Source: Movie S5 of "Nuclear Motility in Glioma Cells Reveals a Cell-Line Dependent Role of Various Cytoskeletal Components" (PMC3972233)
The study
The authors grow rat C6 and human U87 glioma cells on narrow printed fibronectin strips (200 by 5 µm), which force single cells into a long, thin shape. They film how the nucleus and the cell move, and test the parts played by actin, microtubules, motor proteins and the centrosome.

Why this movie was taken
It is part of the description of microtubule behaviour in C6 cells confined to a strip. The cell transiently expresses YFP-EB3, a protein that marks the growing (plus) ends of microtubules; the caption mentions no drug treatment. There is one panel, in greyscale, with YFP-EB3 signal bright on black; the strip and the nucleus are not separately labelled. A single plane was imaged on a spinning disc microscope every 400 ms. The printed clock runs from 0 to 39 sec. Scale bar 10 µm. The paper does not say which way the nucleus of this cell was moving.

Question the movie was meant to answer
Where in an elongated C6 cell are microtubule ends growing, and in which directions do they travel?

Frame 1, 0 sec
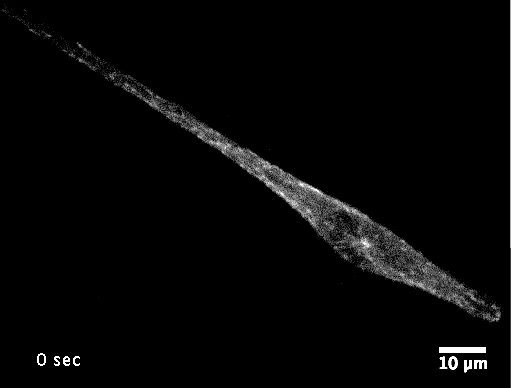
This C6 glioma cell, squeezed onto a 5 µm fibronectin strip, has to arrange its microtubules along essentially one axis. Microtubules grow by adding GTP-tubulin at their plus ends. EB3 recognises the freshly added lattice and leaves as it matures, so a growing end carries a short comet of YFP-EB3, while paused or shrinking ends lose it. In many cells the centrosome nucleates microtubules and anchors their minus ends, so comets radiate outward; non-centrosomal arrays can send them other ways. That polarity matters because dynein and kinesins read it when they pull or push on the nucleus. The movie tests where ends grow and which way they travel.

At the start, the cell is strongly asymmetric: one thin process extends more than 70 µm from the swollen body and out of the field, while the opposite end is short and blunt. YFP-EB3 forms specks and short streaks in both extensions and along the body's margins, over a haze that is probably unbound protein. The brightest focus, within the body, is probably the centrosome, though no marker confirms it. Dimmer areas lie on either side of it; one may be the nucleus, but its outline is unclear in this single plane. Growth direction cannot be read from one frame.

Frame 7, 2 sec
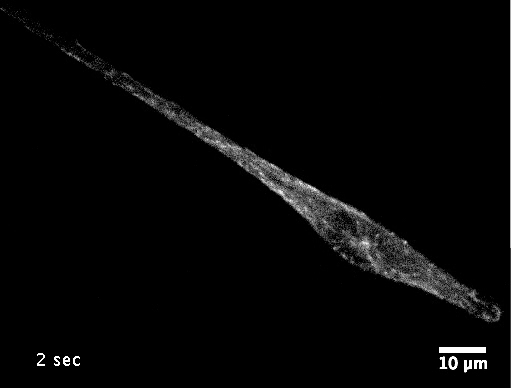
Microtubules are already growing away from the body at both ends of the cell, while the probable centrosome between them keeps its place, as expected of an anchored organizing centre. In 2.4 s the YFP-EB3 specks in the long process shift roughly 0.6 µm toward its tip, and those toward the blunt end shift about 0.5 µm the other way. Both are near 0.2–0.25 µm/s, somewhat slower than the roughly 0.3 µm/s at which most EB3 comets move in spread fibroblasts (PMC6698575). So short a time shows the trend better than it follows any one end.

Faint rays extend from the focus toward both sides of the body, and the one toward the nearer margin becomes more distinct. This probably marks growing ends leaving the focus in close succession, though EB3 weakly decorating the lattice or a microtubule tilting into the plane could look the same. On the opposite margin, a speck brightens almost in place, so that end may be growing slowly along the cortex or through the plane. The cell's outline is essentially unchanged.

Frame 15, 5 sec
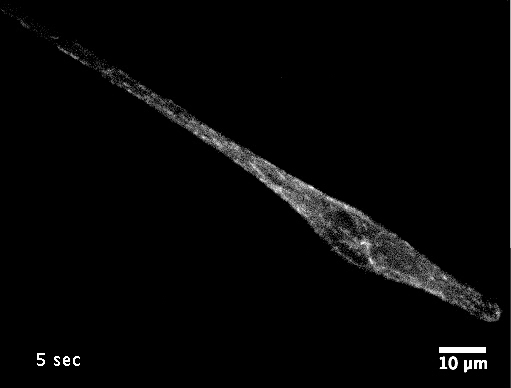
A microtubule track beside the probable centrosome now carries more YFP-EB3, most likely because several ends are growing along it away from the focus. The faint line toward the nearer margin has become a bright, curved streak about 4 µm long, longer than a typical single comet. Its brightest segment moves outward by about 1 µm, from roughly 3 to 4 µm from the focus, as growing ends would; EB3 on a bundled lattice may add a steady component. The streak bends around the smooth, evenly hazy region toward the blunt end, perhaps because the nucleus lies there and deflects it.

In the long process, the outer end of a streak along one edge advances about 1 µm away from the body and most other specks move the same way. One faint comet far out does the opposite, advancing about 1 µm toward the body, so a few microtubules there probably point inward. Toward the blunt end, specks again shift tipward. The speck on the opposite margin dims while creeping about half a micron tipward, so that end is slowing, stopping or leaving the plane.

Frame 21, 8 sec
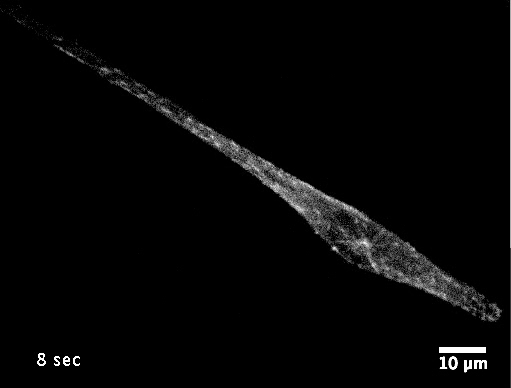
The growing ends on the curved track are moving outward from the probable centrosome, which itself stays put. The track keeps about the same amount of YFP-EB3, but its brightest segment now lies about 5 µm from the focus, closer to the nearer margin. Movement of the label along the path is what successive growing ends would give, and a slight focal change would not.

Meanwhile, a compact YFP-EB3 spot on the cell margin nearest the focus, toward the long process, brightens without moving for about 1.5 s. A faint line runs from the focus partway toward it, so a microtubule may have reached the cortex there. Because EB3 usually leaves stalled ends, the lasting spot probably means slow growth against the cortex, growth along the sidewall through the imaging plane, or several ends converging.

Far out in the long process, the edge streak's outer end advances another 1 µm or so away from the body, while the faint comet near it continues toward the body. Most plus ends therefore point outward, with at least one exception. Toward the blunt end, specks keep shifting tipward at about 0.2 µm/s.

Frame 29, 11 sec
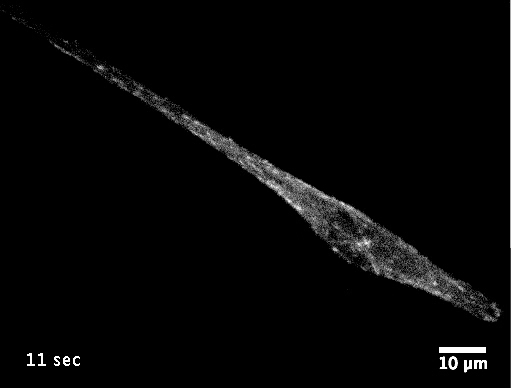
Microtubule plus ends are still growing outward along the long process, now with more than one marker of that direction. The YFP-EB3 streak at its edge extends another 1 µm or more away from the body, and a separate bright spot nearer the body shifts the same way. Roughly 0.3 µm/s is ordinary comet speed. The single inward comet advances about 1.4 µm toward the body at a similar speed, so the array is mainly but not wholly plus-end-out.

The probable centrosome stays anchored, but its bright focus now looks like two adjoining spots. The second lies just over 1 µm from the core on the long-process side and edges outward, so comets just leaving the focus are likelier than a centriole pair, though this plane cannot exclude one. The curved track dims as its brightest segment reaches about 6 µm from the focus, as if that group of ends is moving on. The cortical spot loses part of its brightness in place, so growth there is probably tapering off.

Toward the blunt end, comets move tipward at about 0.2 µm/s, again away from the body.

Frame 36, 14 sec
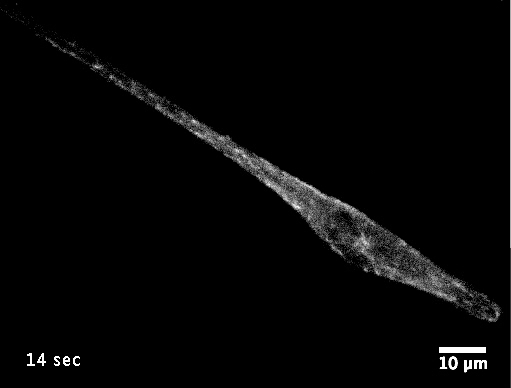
Microtubule plus ends keep growing outward in the long process, at a steady pace. The YFP-EB3 edge streak's outer end and the separate bright spot each advance nearly 1 µm from the body. The lone inward comet advances about 1.4 µm against this flow, so its path is now too long and too even to be flicker.

The probable centrosome remains in place, but its two adjoining spots merge into one irregular, star-like focus. New short rays leave it toward the long process and the opposite margin, and their bright ends start to move outward. That weakens the centriole-pair reading and fits ends emerging in changing directions. The curved track toward the nearer margin persists, then becomes less distinct. The cortical spot fades, so growth there probably ended or left the plane.

A speck brightens on the opposite margin without advancing, so it may be a slowed end or one crossing the plane. Toward the blunt end, individual specks are hard to hold by eye, but as a group they move tipward, so most plus ends there also point away from the body.

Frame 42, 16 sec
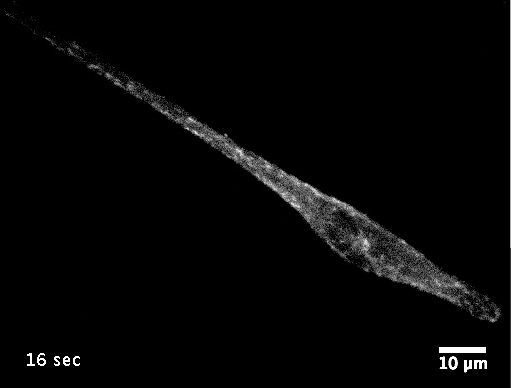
The probable centrosome holds its position while a burst of growing ends moves away from it. The star-like YFP-EB3 focus first shows short arms, then draws into a compact, brighter core within about a second. One bright end on the path toward the long process and opposite margin keeps moving outward, now about 2 µm away. The arms therefore shorten partly because their ends have moved on, and the brighter core may hold ends just starting to grow, although a slight focal shift could contribute. The curved track toward the nearer margin stays weak.

In the long process, a bright spot moves nearly 1 µm farther from the body, again about comet speed, and the signal farther out shifts the same way. The inward comet advances about 1 µm toward the body. Another spot closer to the body brightens with almost no outward travel and, if anything, edges bodyward, so overlapping comets or a second inward end are possible.

The speck on the opposite margin stays put, suggesting slow growth or several ends at the cortex. Toward the blunt end, comets continue tipward at about 0.2 µm/s.

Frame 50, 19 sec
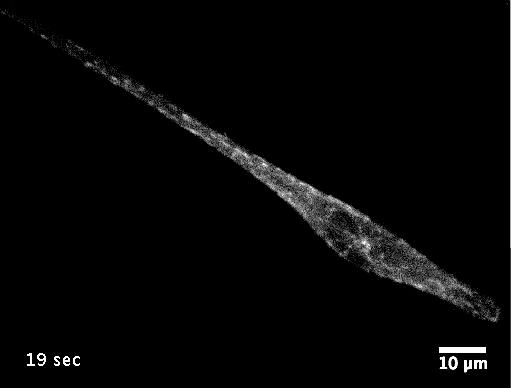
A growing microtubule end can now be followed away from the probable centrosome, toward the opposite margin and the long process. Its YFP-EB3 signal lies along a faint ray between the two dim regions and advances about 1 µm, from roughly 2.5 to 3.5 µm from the focus, at 0.3 µm/s. The ray marks plus-end-outward growth from the focus rather than a static fibre, although the instant of leaving the bright core is hidden. Because the ray skirts both dim regions, it does not show which one is the nucleus. The focus itself stays put and becomes spotty, as if more ends are starting to grow there, while the curved track toward the nearer margin is weak.

In the long process, three YFP-EB3 spots, one nearer the body and two farther out, each shift about 1 µm outward. That roughly 0.3 µm/s matches the earlier pace and extends plus-end-outward growth over much of the process. The one clear inward comet still advances, about 1 µm toward the body. Toward the blunt end, specks shift tipward at about 0.2 µm/s.

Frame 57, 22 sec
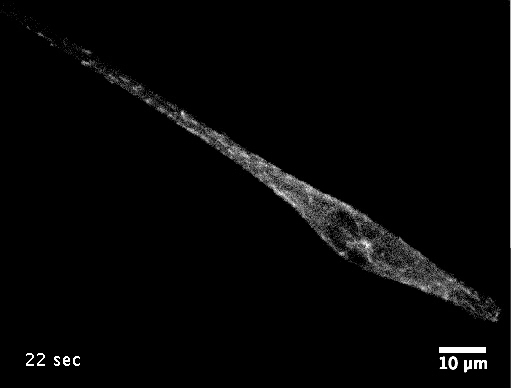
Microtubule growth beside the probable centrosome begins to turn back toward the nearer margin. The curved track is still weak, but new YFP-EB3 leaves the focus at its inner end and spreads outward over the first 2 µm or so. A second, shorter arm brightens toward the same margin on the long-process side, where a cortical speck brightens in place and then dims. Reuse of the earlier path suggests that new ends follow existing microtubules or a fixed gap around the dim regions. The ray toward the opposite margin weakens, although the end that ran along it is still moving outward, now about 4 µm from the focus.

In the long process, a bright spot again moves about 1 µm away from the body, and specks farther out shift slightly less, still at comet-like speeds. The far inward comet gains about 1.5 µm toward the body, so oppositely directed growth persists as a small minority. Toward the blunt end, comets keep moving tipward at about 0.2 µm/s.

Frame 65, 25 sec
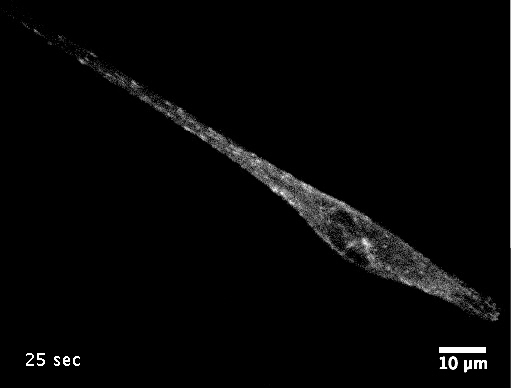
Microtubule growth around the probable centrosome now favours the nearer margin, along two paths. The curved track gains YFP-EB3 steadily as its leading signal advances from about 2 to 4 µm from the focus, so ends are probably entering it in succession. The shorter arm ends in a distinct spot about 3 µm from the focus that brightens for a second or so without advancing, then dims. A freely growing end would have moved visibly, so this may be a stalling end, growth tilted through the plane, or a crossing of several microtubules.

In the long process, a far spot on one edge moves roughly 1 µm outward, again at comet speed, while a spot nearer the body holds still and fades. On the opposite edge, a far comet moves about 1.5 µm toward the body. Its path runs on without a break from earlier intervals, so this is one inward-growing plus end, and the process contains a minority of microtubules with reversed polarity. Toward the blunt end, comets move mainly tipward, a little more slowly, at about 0.15 µm/s.

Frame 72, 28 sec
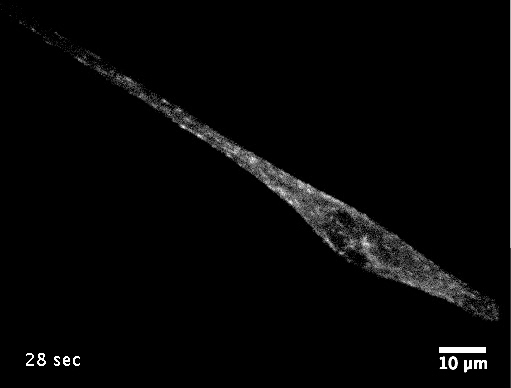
Microtubule plus ends keep growing toward the tip of the long process, and one can now be followed near the process base. There a YFP-EB3 spot moves about 1 µm away from the body, brightening as it goes. Farther out, edge spots shift a similar distance outward, so the bias toward outward growth begins close to the body.

On the opposite edge, where the body narrows, a dim spot shifts nearly 1 µm toward the body; crowding makes it only a probable inward end. The clear inward comet far out advances about 1 µm too, so reversed microtubules may not be confined to one place.

The probable centrosome stays put as a new short arm grows from it toward the opposite margin, its bright end moving outward over the first micron or more. The spot on the short arm toward the nearer margin lasts for most of the interval without advancing, then weakens, favouring a stalled end or microtubule crossing. The curved track persists. Toward the blunt end, comets move tipward at about 0.2 µm/s.

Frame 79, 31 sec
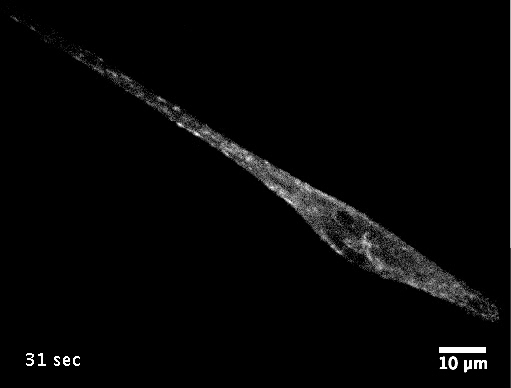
Microtubule growth beside the probable centrosome is again concentrated on the curved path toward the nearer margin. The YFP-EB3 track there becomes continuous, about 6 µm long, and it persists to the end of the interval. Several bright segments move outward along it at comet-like speed, so ends in succession explain it better than static label on a bundled lattice. A short arm toward the opposite margin, still lengthening, gives the whole a bent-rod shape. The side arm's stationary spot becomes indistinct. The track still curves around the smooth hazy region toward the blunt end, which again fits a nucleus there, though unconfirmed.

In the long process, paired spots on one edge, two on the other and the spot nearer the body each shift roughly 0.5–1 µm outward, at comet speed. The far inward comet advances nearly 1 µm toward the body. Where the body narrows, the possible inward spot becomes too dim to follow, which leaves it open. Toward the blunt end, comets again move tipward at about 0.2 µm/s.

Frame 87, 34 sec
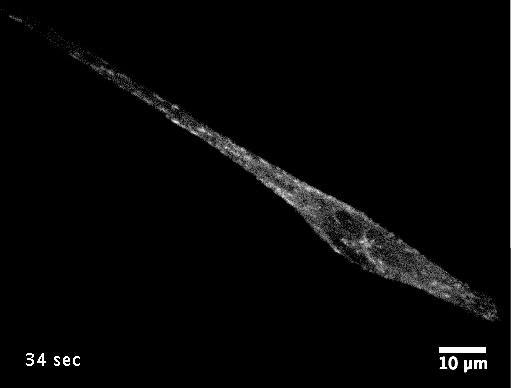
The probable centrosome now supports growth along several paths at once, as expected of a radial organizing centre. The focus stays put while its YFP-EB3 signal changes from a bent rod to an irregular star. Its side arm on the long-process side becomes more distinct as a bright end moves outward along it, to about 4 µm from the focus. The arm toward the opposite margin also lengthens. The curved track persists but looks more broken, with bright segments still moving outward. The directions are read from ends moving away from the focus, though the moment each leaves the core is hidden.

A cortical streak on the nearer margin barely moves, suggesting slow growth or several ends at the cortex. In the long process, two bright spots on one edge each move about 1 µm outward, at comet speed. The earlier inward comet advances about 1 µm toward the body, and a second appears near the visible end of the process and also moves inward. Toward the blunt end, short streaks move tipward at about 0.2 µm/s.

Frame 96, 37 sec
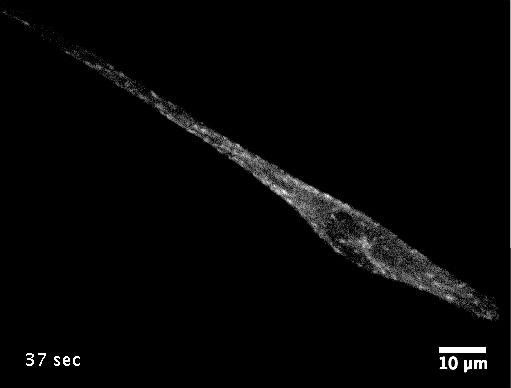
Microtubule plus ends continue to grow outward along the long process, against a small inward minority. Far along the process, a YFP-EB3 spot on one edge moves a little over 1 µm away from the body and another on the opposite edge shifts slightly less, both at comet-like speed. Two comets far out move the other way by about 1.5 µm each, and a dimmer one near the process base probably does too.

The probable centrosome stays fixed as its star-like signal narrows. The curved track remains labelled and its leading segment moves outward, now beyond 8 µm from the focus. The side arm looks thinner, but the bright end on it is still moving away. The nearby cortical streak fades in place, so ends there probably stalled and lost EB3, or left the plane. On the opposite margin, near the process base, a spot brightens with little travel, so it gives no direction.

Toward the blunt end, comets move tipward at about 0.2 µm/s, so most plus ends there point away from the body as well.

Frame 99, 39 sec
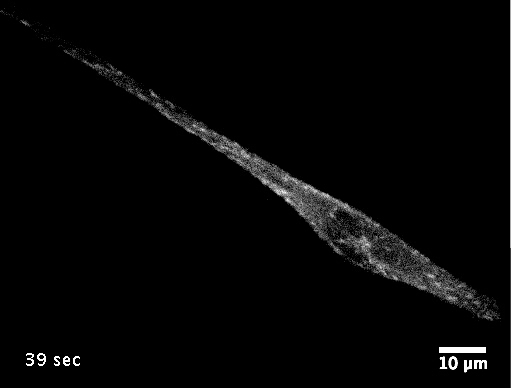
Microtubule ends are still growing away from the body at both ends of the cell as the movie closes. This last interval spans only just over a second, so a comet should advance less than half a micron. Specks in the long process shift outward by about 0.3 µm, and those toward the blunt end shift about 0.2 µm tipward. The probable centrosome remains anchored; its curved track becomes more broken, as if fewer ends are entering that path, and the side arm toward the long process persists weakly.

Over 39 s, growth is predominantly outward in both extensions, at roughly 0.2–0.35 µm/s. Near the focus, every end that could be followed over more than about 1.5 µm moved away from it. This makes it an active organizing centre, probably the centrosome, though many ends first appear farther out and need not have started there. A small minority grows inward; the clearest such end covered about 14 µm in the long process. The focus did not move, so the movie reports microtubule organization rather than nuclear movement.

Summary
This elongated C6 cell keeps its microtubules growing outward from a fixed centre. YFP-EB3 binds freshly added lattice at plus ends, so moving comets report growth and its direction. From 0 to 39 s the brightest focus, probably the centrosome, stays in place within the body while comets leave it along changing paths. A curved track toward the nearer margin is bright from about 5 to 9 s, fades to a minimum around 19–22 s, and recovers to a continuous streak at 31 s. Bright segments move outward along it, so bursts of ends share one path. Ends also travel toward the opposite margin and the long process from about 13 s and again from about 25 s. In both extensions comets advance away from the body at about 0.2–0.35 µm/s, with a few inward exceptions. Some cortical spots brighten and fade in place, probably where ends stall or leave the plane. The focus hardly moves, so the movie does not show how this array acts on the nucleus.

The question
The movie answers it well within one plane. Ends grow in both extensions, along the margins and around the probable centrosome. In the long process, about nine in ten of the comets that could be followed for 8 s or more moved toward the tip, at a median near 0.24 µm/s. Toward the blunt end, most comets with clear travel moved tipward, at about 0.2 µm/s, and only a few moved back. Around the focus, every comet followed over more than about 1.5 µm moved away from it. The array is therefore radial and mainly plus-end-out on both sides. Many comets first appear away from the focus, so this does not show that all of these microtubules are centrosomal; in spread fibroblasts only a small part of them are (PMC6698575).

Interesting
1. A few plus ends grow inward. One comet travels about 14 µm toward the body along the outer long process, at 0.37 µm/s, and another starts near the visible end late on. They may come from non-centrosomal sites or from microtubules that turned around at the tip; this is a guess. Filming EB3 with a minus-end marker such as CAMSAP would tell these apart, and would show whether motors meet mixed tracks there.

2. YFP-EB3 spots linger at the margin around 7–14 s and again around 29–35 s. They could be cortical sites where ends slow or are captured, which would give dynein a place to pull. In myoblasts, captured ends alternate short growth and shrinkage at the cortex (PMC1971230). Confidence is low here, because growth through the plane looks similar. TIRF imaging with dynein or a cortical capture protein, then depletion of that protein, would test this.

3. The probable centrosome lies between several dark pockets on the long-process side and a smooth hazy region toward the blunt end. The hazy region is roughly as large as a Hoechst-stained C6 nucleus in the same study's centrosome movie, about 13 by 7 µm, and comets are weak in its core, whereas the dark pockets are too small. The nucleus is therefore probably there, with the centrosome on its long-process side. Some comets cross its edge, perhaps above or below it. DNA and centrosome markers, followed over hours, would show whether this order predicts nuclear movement.

